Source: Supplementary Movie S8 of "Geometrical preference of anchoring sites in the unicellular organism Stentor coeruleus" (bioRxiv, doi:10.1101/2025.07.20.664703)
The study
The authors put single cells of the swimming ciliate Stentor coeruleus, collected from a river in Japan and kept in culture, into shallow, quasi-2D agarose chambers with walls of different shapes, and film how they swim and where they attach.

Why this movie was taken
It is one of a set of close views of a cell at corners of different shape. Here the corner has a curvature radius of 0.18 mm, the roundest of three corner types in a star-shaped chamber; a companion movie shows a 0.04 mm corner. The clip is untreated and label-free: brightfield under dim red-filtered light, one view, no fluorescent markers. Chamber recordings were taken at 4 frames per second; the movie plays at 2× speed. No clock is visible in the two frames checked. Scale bar 0.5 mm. The legend does not say whether the chamber outline was drawn on this movie.

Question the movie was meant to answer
How does the cell move, and at what speed, in and around a corner of this curvature?

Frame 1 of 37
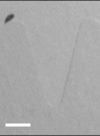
The system is a single *Stentor coeruleus*, a giant ciliate that alternates between free swimming and anchoring. Rows of body cilia propel it, and a band of larger membranelles rings its broad anterior end, driving feeding currents and contributing to swimming. The tapered posterior carries the holdfast, with which, as known from other work, a settled cell attaches before stretching into a long trumpet. Calcium-triggered contraction of cortical myonemes can shorten it within milliseconds, and ciliary reversal lets it back up or turn.

Here the shallow agarose chamber confines swimming nearly to a plane, and the star arm narrows from a mouth about 1.1 mm wide to a rounded tip. The experiment asks whether the cell enters this corner, how fast it moves there, and whether the curved end lets it turn smoothly or makes it stop, reverse or linger.

The cell is still outside the arm, beside the rounded wall separating it from the neighbouring arm. Its compact teardrop body, roughly 0.26 by 0.11 mm, fits a swimming form rather than an extended, feeding trumpet. The blunt end is probably anterior, pointing away from that wall into the open chamber. One frame cannot establish its speed or direction, and the cilia are not resolved.

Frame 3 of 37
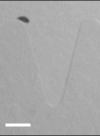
The *Stentor* is swimming forward around the rounded wall at the mouth of the arm, and its blunt end leads, which supports that end being anterior. Its heading swings by about 60° over two steps, from pointing out into the chamber to pointing obliquely toward the arm. The earlier idea that it was heading away from the wall now looks wrong: it is skirting it.

The cell advances about 0.14–0.16 mm per step, or roughly 0.6 mm/s if each frame is one 0.25 s exposure, with no obvious slowing during the turn. Such continuous progress fits sustained forward ciliary beating, without a visible stop, reversal or myoneme contraction.

Simple blocking by a wall that curves away would not by itself turn the cell inward. The body's asymmetric, slightly bent outline and uneven thrust from the membranelles probably bias its path, perhaps aided by flow or ciliary contact at the wall. A spontaneous turn remains possible.

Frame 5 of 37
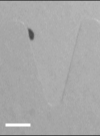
The *Stentor* has followed the curved wall into the arm and now swims along its straight side toward the rounded tip, blunt end leading. Its body axis turns about 30° and then about 20°, ending nearly parallel to the side wall, with the tapered posterior right beside the agarose. A turn that matches the wall's bend strengthens wall-following over the spontaneous turn left open earlier, though the cell must still follow the straight side for this to be convincing.

The cell covers about 0.17 mm per step, or roughly 0.65–0.7 mm/s at one frame per 0.25 s, so turning costs it no obvious speed and ciliary thrust appears sustained.

Its flatter flank stays toward the wall and its convex flank toward open water. Free-swimming *Stentor* usually rolls about its long axis, so this cell is probably rolling little, letting asymmetric thrust steer it steadily wallward; sparse sampling could hide complete rolls. Nothing yet indicates attachment.

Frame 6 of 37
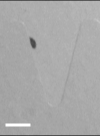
The *Stentor* stays alongside the straight side wall as it swims deeper into the arm, which meets the test set earlier and favours wall-following over a chance turn, although one step is a short stretch. It advances about 0.18 mm, roughly 0.7 mm/s if the step is 0.25 s, so ciliary propulsion continues without visible slowing.

Its wallward turning has stopped: the path runs nearly parallel to the wall, while the blunt anterior swings only some 5–10° toward open water, close to the measurement limit. Steady asymmetric thrust alone should have kept the cell turning, so the wall probably counters that bias through direct contact or squeezed flow between cilia and agarose. A small sway from body rolling could also explain the tilt.

The convex flank still faces open water, giving no sign of a roll. Body length is nearly unchanged, with no visible contraction or extension toward the attached form.

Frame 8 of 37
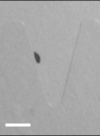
The *Stentor* keeps gliding along the straight side wall, which makes wall-following more secure: counting the previous step, it has now held a straight, wall-parallel course for about 0.48 mm, or two body lengths. It advances about 0.15 mm in each of the two steps (about 0.6 mm/s at 0.25 s per step), a little below the previous estimate but within the earlier range, so ciliary propulsion is sustained, with no stop or reversal.

The tapered posterior stays beside the agarose while the blunt anterior points several degrees toward open water. Because this tilt persists without carrying the cell away from the wall, it looks more like a steady balance than the rolling sway suggested earlier. Probably a wallward bias in membranelle and body-cilia thrust is offset by contact or near-wall flow. The convex flank still faces open water, though rolls between frames cannot be excluded. Body length is essentially unchanged, and the rounded tip remains about 0.9 mm ahead of the anterior, so its curvature is not yet being tested.

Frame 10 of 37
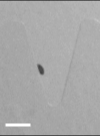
The *Stentor* still follows the straight wall toward the rounded tip, but it slows for the first time inside the arm. It covers about 0.15 mm in the first step and only about 0.09–0.10 mm in the second, so its speed falls from roughly 0.6 to 0.4 mm/s if both steps are 0.25 s. Both ends of the cell advance less, so the whole cell slowed, and contraction does not explain it.

Weaker net thrust from the cilia or more drag against the agarose is the likely cause. A response to the corner seems premature: the tip is still about 0.65 mm ahead of the anterior, and the opposite wall is several body widths away. A single short step could also be ordinary fluctuation or uneven frame timing.

The slight tilt away from the wall and the outward-facing convex flank persist, supporting the steady balance proposed earlier. The cell shows no reversal, extension or attachment.

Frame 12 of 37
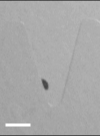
The *Stentor* regains its earlier pace while following the straight wall toward the corner, so the slowing noted before was brief. It advances about 0.14 mm and then 0.16 to 0.17 mm, or roughly 0.55 and 0.65 mm/s at 0.25 s per step. Recovery as the arm narrows to about four body widths argues against progressive braking by the corner or lasting extra drag. A passing dip in net ciliary thrust, or uneven frame timing, fits better.

The cell's path remains parallel to the wall while its anterior still tilts several degrees toward open water, so the proposed balance between wallward thrust and near-wall resistance holds. Its convex flank continues to face outward and its length is unchanged, with no reversal, contraction or attachment.

The anterior is now about 0.35 mm from the tip and probably about 0.2 mm from where the wall begins to curve. Curvature has therefore not yet been tested, although the next few steps should test it.

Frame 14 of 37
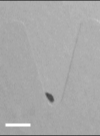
The *Stentor* reaches the rounded corner and begins turning with it, while still swimming forward. Its body axis rotates about 13–15° away from the followed wall, mostly in the second step, as the blunt anterior comes within about 0.1 mm of the curved end. This is the opposite sense from its turn around the wall at the arm's mouth, so a fixed steering bias cannot explain both. The agarose probably redirects the anterior through contact or squeezed near-wall flow; active ciliary steering is also possible.

The cell advances about 0.16 mm and then 0.12 mm, slowing from roughly 0.65 to 0.45 mm/s at 0.25 s per step. Drag near the curved wall or reduced thrust could be responsible, but the earlier brief slowing makes one short step weak evidence. Both ends slow together and body length is unchanged, giving no sign of myoneme contraction. The cell has not reversed or stopped; whether it can sweep round to the opposite wall remains open.

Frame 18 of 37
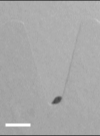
The *Stentor* sweeps around the rounded end to face the opposite wall, so this corner redirects it without a visible stop or reversal. Its axis rotates almost 90° in four steps, with the blunt anterior leading. Its centre traces an arc of roughly 0.10 mm radius, a little tighter than the 0.18 mm wall radius minus half a body width. That near match suggests the wall guides the turn, rather than the cell spinning in place.

Progress is costly: the steps shrink to about 0.07 mm and then 0.035–0.04 mm, or roughly 0.3 falling to 0.15 mm/s at 0.25 s per step. The slowing doubted earlier is therefore sustained. Probably the anterior, which comes almost onto the opposite agarose, pushes obliquely against it, so part of the ciliary thrust is spent against the wall; reduced or altered beating could also contribute.

The bent outline becomes nearly symmetric and about 10% broader, which suggests a partial roll or straightening of the body. The posterior keeps moving, so the holdfast has not anchored, and nearly constant body length argues against a myoneme twitch. Another 40° of turning would align the cell with the opposite wall.

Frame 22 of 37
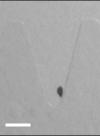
The *Stentor* completes its turn out of the corner and starts back along the opposite wall, still swimming forward. Its axis rotates about 60° in total, fastest in the first two steps. The tapered posterior swings round the curved end, travelling slightly farther than the anterior, so the holdfast is clearly free.

The cell turns past alignment, leaving its anterior about 15–20° toward open water, yet its path stays nearly parallel to the wall. The outline is bent again, with its flatter flank facing the agarose, the same cell side as on entry, which fits the proposed balance between wallward thrust and contact or near-wall flow.

Speed bottoms near 0.15 mm/s during the swing, then climbs to about 0.2 and 0.25 mm/s at 0.25 s per step. Recovery after alignment supports anterior pushing as part of the cost, but the cell remains well below its entry speed, so lingering drag or reduced ciliary thrust probably contributes. It looks nearly 10% shorter than on entry, gradually, which fits tilt or mild rounding better than a myoneme twitch.

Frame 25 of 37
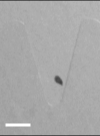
The *Stentor* peels away from the opposite wall and swims obliquely into open water, still blunt end leading. Its axis swings from about 15–20° to just over 50° off the wall, mostly in the first two steps, while its centre moves from about 0.08 to 0.16 mm from the agarose. The balance proposed earlier therefore fails here: a wallward bias no longer holds the cell to the surface.

The turn continues in the same sense as at the corner. At this scale inertia cannot carry it on, so something must supply torque. Near-wall flow or contact at the posterior probably helped early, but changed membranelle steering or a partial body roll is also possible, since the flatter flank is now less distinct. The outline is briefly shortest one step before the end and lengthens again, which could be a tilt in depth or a slight, passing contraction.

Speed holds near 0.3 mm/s (0.07–0.08 mm per step at 0.25 s), under half the entry pace. Because it stays low as the cell leaves the wall, reduced or redirected ciliary thrust looks likelier than side-wall drag alone. The posterior also leaves the wall, so the cell has not attached.

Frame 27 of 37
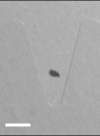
The *Stentor* keeps veering across open water toward the wall it first followed, still swimming forward at a steady 0.3 mm/s or slightly more (about 0.08 mm per 0.25 s step). Its axis swings another 25–30°, faster in the second step, to roughly 80° from the wall it left. Its path turns out more slowly, to about 40° and then 55° from that wall, so the cell slips toward its flatter-flank side, as it did on entry.

The posterior is now about one body width clear of the agarose, yet turning does not fade. That weakens a push from the wall and favours torque from the cell's own membranelles and body cilia. The bend seen along the walls has largely faded and the outline is nearly symmetric, but it has not reversed: what remains bulges on the same side as before. A half roll is therefore not supported. A partial roll or straightening of the body could have weakened the old bias, although neither alone explains a turn the other way, so changed ciliary beating is probably involved. Low speed in open water again points to reduced or redirected ciliary thrust.

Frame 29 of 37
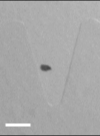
The *Stentor* crosses to the wall it first followed and speeds up, still swimming forward. It advances about 0.09 mm and then 0.12 mm, or roughly 0.35 rising to 0.45 mm/s at 0.25 s per step. Cilia-driven propulsion is therefore probably recovering or becoming better aligned with the path, although it remains below entry speed. The cell accelerates even with its anterior only about half a body width from the agarose, so there is no sign of braking ahead of contact.

Turning continues in the same sense but slackens, about 15° over two steps. The body points about 60–65° to the wall ahead, while the path meets it at only about 40°. The outline stays nearly symmetric, with a faint bulge still on the flank facing the corner, so no further roll is evident and the slackening turn more likely reflects a change in ciliary torque. Blur and body flexing leave that tentative. Neither contact nor attachment is visible yet.

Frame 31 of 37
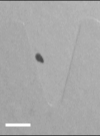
The *Stentor* meets the first-followed wall obliquely and swings into line with it, now heading back toward the arm's mouth. Its angle to the wall falls from about 65° to 50° and then about 20°, while its path goes from oblique to nearly parallel, with no visible stop or reversal.

This turn runs opposite to the one that carried it across the arm, and it begins with the anterior almost at the agarose. As at the corner, the anterior is deflected away from the wall, which supports redirection by contact or squeezed flow. The cell's own bias could also contribute: its bent outline has returned, with the bulge on the same body side as on entry, now toward the wall, and the flatter flank toward open water. Turning toward the flatter side, as at the arm's mouth, would give the same turn. If that bias dominates, the cell should veer off again.

Speed holds at about 0.45–0.5 mm/s (0.11–0.12 mm per 0.25 s), about three times the corner minimum. Ciliary propulsion has thus largely recovered, and nearing a straight wall costs far less than rounding the concave end. The posterior keeps advancing, so the cell has not attached.

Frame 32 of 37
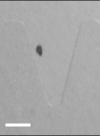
The *Stentor* has turned past alignment with the wall and is easing away from it, swimming forward toward the arm's mouth. Its axis rotates another 25° or so, from about 20° into the wall to about 5° toward open water. Its centre drifts from about 0.09 to 0.13 mm from the agarose.

Contact or squeezed flow probably started this turn, but rotation continuing as the gap opens suggests the cell's own cilia are also steering. The bulging flank still faces the wall and the flatter one open water, so veering toward the flatter side is what the bias idea predicted. This is only one step, however, and lingering near-wall flow could also contribute.

The cell advances about 0.16 mm, or roughly 0.65 mm/s at 0.25 s per step, back to its entry pace. The slow phase around the corner was therefore reversible, fitting a temporary loss or misdirection of ciliary thrust. Body length is unchanged over this step, with no sign of contraction or attachment.

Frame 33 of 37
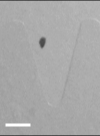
The *Stentor* leaves the wall and swims obliquely into open water toward the arm's mouth, as predicted if its own steering bias dominates. Its axis turns another 20° or so in the same sense, to about 25° off the wall, while its centre moves from about 0.13 to 0.24 mm from the agarose. Because turning continues with its near flank more than a body width clear, lingering near-wall flow is now a weaker explanation, and uneven thrust from membranelles and body cilia a stronger one.

The path points further outward, about 35–40° from the wall, so the cell slips sideways toward its flatter flank. It slipped toward that same body side on entry and during the crossing, even though the crossing turn ran the other way. A slip that keeps its side suggests thrust set obliquely to the body axis, probably by the asymmetric oral end, and argues against full rolling along a helix.

Speed is nearly 0.7 mm/s (0.17 mm per 0.25 s), fully within the entry range, so the corner left no lasting loss of propulsion.

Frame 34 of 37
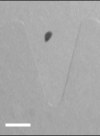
The *Stentor* keeps steering itself in a smooth arc across open water. Its axis turns another 15–20° in the same sense, to about 40–45° off the wall it left, while its centre moves from about 0.24 to 0.38 mm from that agarose. Several body widths of water now separate them, so near-wall flow can hardly supply the torque. Uneven thrust from membranelles and body cilia is the best explanation. The outline stays asymmetric, with the flatter flank inside the turn, as the bias idea predicts.

The path rotates by about 20°, nearly matching the body, and still points some 15–20° further outward than the axis. That constant offset fits steady turning with sideways slip, and again gives no sign of helical rolling, though one step cannot exclude it.

Speed stays near 0.65 mm/s at 0.25 s per step, so propulsion remains fully recovered. There is no visible contraction or attachment.

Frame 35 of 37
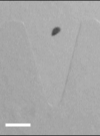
The *Stentor* holds its self-steered arc and crosses the middle of the arm just inside its mouth, swimming forward. Its axis turns another 20° in the same sense, to about 60° off the wall it left, with more than half a millimetre of water now between its centre and that agarose. The flatter flank again lies inside the turn. A turn this steady so far from any wall further supports uneven thrust from the membranelles and body cilia, and argues against rolling strong enough to cancel the bias. Partial rolls remain possible.

The path turns slightly less than the body, giving an arc of roughly 0.5–0.7 mm radius, much wider than the turn at the rounded end. That contrast fits the wall having tightened the corner turn. The cell advances about 0.18 mm, or 0.7–0.75 mm/s at 0.25 s per step, at or slightly above the top of its entry range. If the bias persists, it should next curve toward the opposite wall's outer end.

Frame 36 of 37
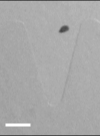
The *Stentor* keeps its self-steered arc and, as predicted, now swims toward the outer end of the opposite wall. Its axis turns another 20° in the same sense, to roughly 80° off the wall it left, with about 0.7 mm of water behind it. The flatter flank still appears to lie inside the turn. Such a repeatable turning rate in open water again favours a persistent imbalance in membranelle and body-cilia thrust. The path still runs slightly further round than the body, by about 10°, so sideways slip continues.

The cell covers about 0.165 mm, or roughly 0.65 mm/s at 0.25 s per step, so the previous slightly higher value was probably fluctuation.

Its anterior is about 0.2 mm from the agarose, with no visible braking, contraction or attachment. The approach is oblique, about 50° to the wall: deflection by contact would probably turn the cell outward, while its own bias would turn it back into the arm.

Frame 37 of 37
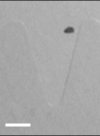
The *Stentor* nears the opposite wall still turning back toward the arm's interior, so its own steering bias prevails so far, with no outward deflection. Its axis swings another 15–20° in the same sense, with the flatter flank inside the turn, and its path now meets the wall almost head-on.

The cell advances only about 0.10 mm, slowing from roughly 0.65 to 0.4 mm/s at 0.25 s per step, as its anterior comes within about 0.1 mm of the agarose. Both ends slow and length barely changes, which argues against contraction. Near-wall drag or a brief thrust dip could explain this; one short step cannot decide, and the cell earlier neared the first wall without braking.

The clip ends before any contact here. Across this single passage, the cell entered at about 0.6–0.7 mm/s, rounded the corner at a minimum near 0.15, and recovered afterward without visibly stopping, reversing or attaching. This corner therefore slowed and redirected it but did not hold it.

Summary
A single *Stentor coeruleus* swims by beating body cilia and anterior membranelles. Uneven thrust and its lopsided body probably steer it, while nearby agarose deflects it. Times assume 0.25 s per frame, the stated recording rate and the spacing of a clocked companion movie. From 0 to 1 s it rounded the wall at the arm's mouth. It then followed the straight side, tilted slightly outward, at mostly 0.6–0.7 mm/s until about 3 s, with one brief dip. It reached the rounded corner at about 3.25 s and turned with it, slowing to about 0.15 mm/s near 4.25 s. By 5.25 s it was leaving along the opposite wall, and by 6 s it had peeled away at about 0.3 mm/s. It crossed the arm, was deflected by the first wall at about 7–7.5 s, and regained 0.6–0.7 mm/s by 7.75 s. It then arced across open water and slowed near the opposite wall at 9 s. I saw no attachment, full stop or reversal.

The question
This movie answers it clearly for one passage, but only partly for this curvature in general. The cell follows the straight wall into the corner (frames 5–12, about 0.6–0.7 mm/s apart from the dip to 0.4 at frame 10). It begins turning and slows to 0.45 (frame 14), then sweeps around the curved end at about 0.3 falling to 0.15 (frames 14–18). It leaves at 0.2–0.3 (frames 22–27) and recovers to 0.6–0.7 (frames 32–36). The corner redirects and slows the cell without holding it. By contrast, the one cell filmed at a 0.04 mm corner nearly stalled (below 0.1 mm/s) for about a second, edged backward, shortened abruptly and left pointing outward. One cell and one visit per corner cannot give a typical speed, or show that the radius itself causes the difference.

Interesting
First, the body is bent, flatter on one side, and its path slips toward that side almost throughout, so thrust is probably oblique to the body axis. The cell turned toward the flatter side on entry (frames 1–5) and on leaving (frames 31–37). It turned the other way at the corner and, with the bend much fainter, while crossing (frames 25–29). The bend faded but never clearly swapped sides, so a half roll is not supported; straightening, a partial roll or changed beating could be involved. Confidence is moderate for the constant side, low for the cause. Sharper imaging of the oral side and cortical stripes would test it.

Second, low speed outlasted the corner by more than a second, even in open water (frames 25–27). Contact may temporarily reduce or redirect ciliary beating; in *Paramecium*, near-wall flow suggests that cilia touching a surface stall [PMC6284593]. I am moderately sure of the lag but not its cause. Drag from the chamber floor or roof could contribute. Imaging beat frequency and flow, with calcium perturbation, would help.

Third, the body looks about 9% shorter (0.225 against 0.247 mm) and 17% broader after the corner, and stays so after speed recovers. Shortening at constant volume would broaden it by only about 5%, so a lasting partial roll that shows a wider face, or flattening, probably contributes; mild myoneme shortening remains possible. Confidence is low. Side-view imaging and many passages would decide.

